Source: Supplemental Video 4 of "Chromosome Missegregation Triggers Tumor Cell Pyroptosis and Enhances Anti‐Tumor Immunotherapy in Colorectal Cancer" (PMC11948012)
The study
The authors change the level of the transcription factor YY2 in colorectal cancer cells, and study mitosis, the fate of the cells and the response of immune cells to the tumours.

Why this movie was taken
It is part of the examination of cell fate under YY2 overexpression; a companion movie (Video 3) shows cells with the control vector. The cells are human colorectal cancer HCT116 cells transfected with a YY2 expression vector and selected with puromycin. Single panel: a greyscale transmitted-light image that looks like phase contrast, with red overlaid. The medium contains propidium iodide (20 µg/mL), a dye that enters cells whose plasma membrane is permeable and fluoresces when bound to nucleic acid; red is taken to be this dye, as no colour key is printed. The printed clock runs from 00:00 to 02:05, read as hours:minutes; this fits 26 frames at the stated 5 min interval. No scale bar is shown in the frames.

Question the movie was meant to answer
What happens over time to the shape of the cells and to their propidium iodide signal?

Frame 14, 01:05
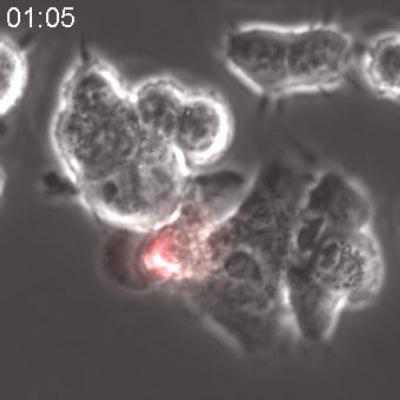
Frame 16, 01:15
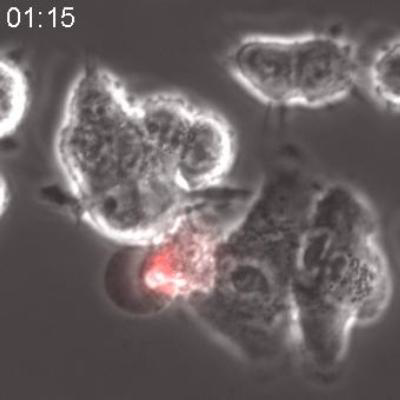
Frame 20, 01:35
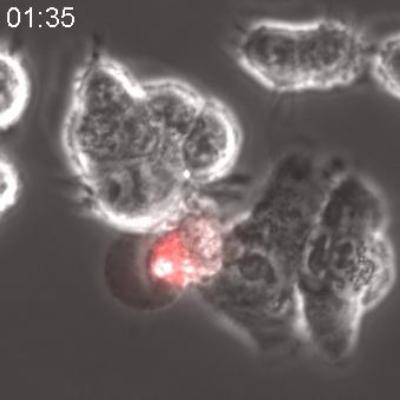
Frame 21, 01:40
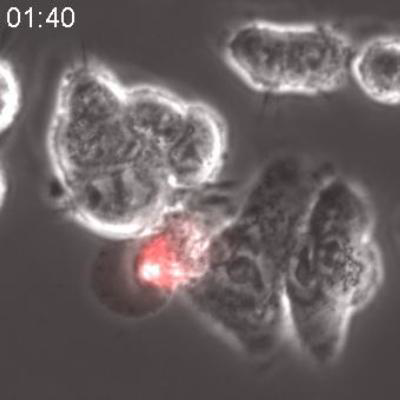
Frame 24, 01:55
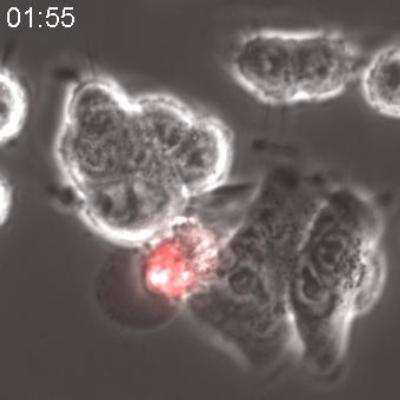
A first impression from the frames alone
A dark bar flanked by pale zones persists about an hour in a cell that becomes more sharply outlined: possible prolonged metaphase with an off-plate mass. Seen: a dark bar is recognisable from about 01:05, clearest from 01:30, with paler cytoplasm on both sides. A fine line sets this cell off from the rest of the island, and a dark compact spot lies off the bar. No anaphase-like separation appears by 02:05. Known: in phase contrast an edge-on metaphase plate looks like a dark bar between clear zones, and an hour without anaphase would be long for most cultured human cells. Inference: this could be a checkpoint-delayed mitosis with an unaligned or polar chromosome mass, which would matter in a study of chromosome segregation. Strong alternatives: the spot is present from frame 1, so it may be a nucleolus; and a straight light/dark step occupies the bar's place from about 00:45, so the bar may be a junction or fold between two overlapping cells.

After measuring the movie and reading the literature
Dark bar beside a spot: boundary or chromosomes?
In one cell of a clump a dark stripe slowly sharpens and looks like chromosomes lined up for division, but it forms at an edge present from the first frame, beside an unchanging spot that could be a nucleolus, so without a DNA label a boundary between two cells or nuclei is somewhat more likely than a stalled division.

What cannot be tested comes first: no DNA or membrane label and no focal series exist for this file, so neither reading can be proved. The count is one cell in one movie.

The bar is real. Following the dark spot beside it, its contrast against the spot side is under 13 grey levels for 35 minutes and 32-52 in all of the last twelve frames. It never splits. Focus elsewhere does not follow it.

Is it a chromosome plate? Three things argue for a boundary between two cells or nuclei. A light/dark edge lies near the bar's place from frame 1, earlier than the 00:45 the first reader gave. The spot is unchanged in 26 of 26 frames, with contrast like that of nucleoli in the control movie, though slightly larger; that comparison rests on six measurements, probably of one nucleus. A second spot in a rounded pale area lies beyond the bar. Nucleoli normally disperse in mitosis.

Four measurements or sightings argue the other way. The edge is not fixed: it moves about 4 pixels, and the darkest line about 8, in the first 40 minutes. The two spots lie at nearly equal distances from the bar, as chromosome masses at two poles would, and the right one weakens as the bar darkens. I looked for a bright nuclear rim around the spot and found none. Boundaries elsewhere in the movie are thin bright lines. The last frames do look like a metaphase plate between clear zones.

A bar score cannot decide: other textures here and at least ten places in the control score as high, and no verified phase-contrast metaphase was available. I put a boundary at about one half, mitosis with off-plate masses at 30%, and mitosis with an unrelated spot at 15%.

Even the mitotic reading would add little. The authors report mitosis lengthened from about 50 to 71 minutes by YY2, single cells far longer, and checkpoint activation; an earlier paper reports the same through BUB3. Plates with polar chromosomes and long delays are known with labelled DNA. Only a stable off-plate mass under YY2 would be new. The paper uses this movie for cell death alone, and its figure clock may not match the movie's, so the hour itself is provisional.

Deciding test: DNA and membrane labels in one field, every 2-3 minutes for several hours. A plate predicts DNA in bar and spot; a boundary predicts membrane along the bar and nuclei on both sides.

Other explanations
1. Prolonged prometaphase/metaphase with off-plate chromosome masses (about 30%). For: a broad band narrows into a dark bar between clear zones; two spots lie at nearly equal distances on either side, as polar masses would, and one weakens; outline sharpens; no anaphase in about 60 min. Against: the left spot is unchanged for 125 min and large relative to the bar, so would be several chromosomes; an edge precedes the bar; no DNA label.
2. Metaphase plate with the spot belonging to an overlapping cell, or a vacuole or inclusion (about 15%). For: late appearance. Against: spot and bar keep their spacing while the field shifts by tens of pixels.
3. Focus or display artefact (about 5%). Against: focus of other regions does not follow the bar; left-spot contrast roughly steady. For: slight softening over time and the fading right spot.
4. Dying cell: not supported; red minus green is 7-9 at the bar and 7 at the spot in all frames.

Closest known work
Nearest: PMC11948012 (opened), same cells and condition: prolonged mitosis and missegregation shown with fluorescence. Left as new: only the off-plate mass in this cell, which is unproven.
PMC11234461 (opened): same laboratory line of work; YY2 lengthens mitosis 53.6 to 73.7 min through BUB3. No off-plate mass in the passages read.
PMC10257419 (opened): CENP-E inhibition gives a plate with polar chromosomes and long mitosis (197 min mean in diploid HAP1). Same picture as rival 1, but labelled DNA and a drug.
PMC9101661 (opened): review; few unaligned polar chromosomes can delay anaphase.
PMC11169520 (not opened, abstract): nucleoli detected without label by holographic phase microscopy.

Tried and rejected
Whole-island phase correlation: large field shifts and a deforming island, so I stabilised on the spot. First bar fit locked onto the right-hand structure in several early frames; replaced in a check. Oriented-bar filters, static and tracked: not specific. Automatic bar length: noisy, so whether the bar reaches the cell outline is not settled. Nuclear rim around the spot: looked for, not found. Focus as cause: not supported. No pixel scale taken from Figure 1J (printed bar 100 um, unverified). Fluorescent movies gave plates but no phase-contrast match. My first version called the edge fixed and gave control nucleoli 42-51; corrected to a 4 px shift and 42-52.

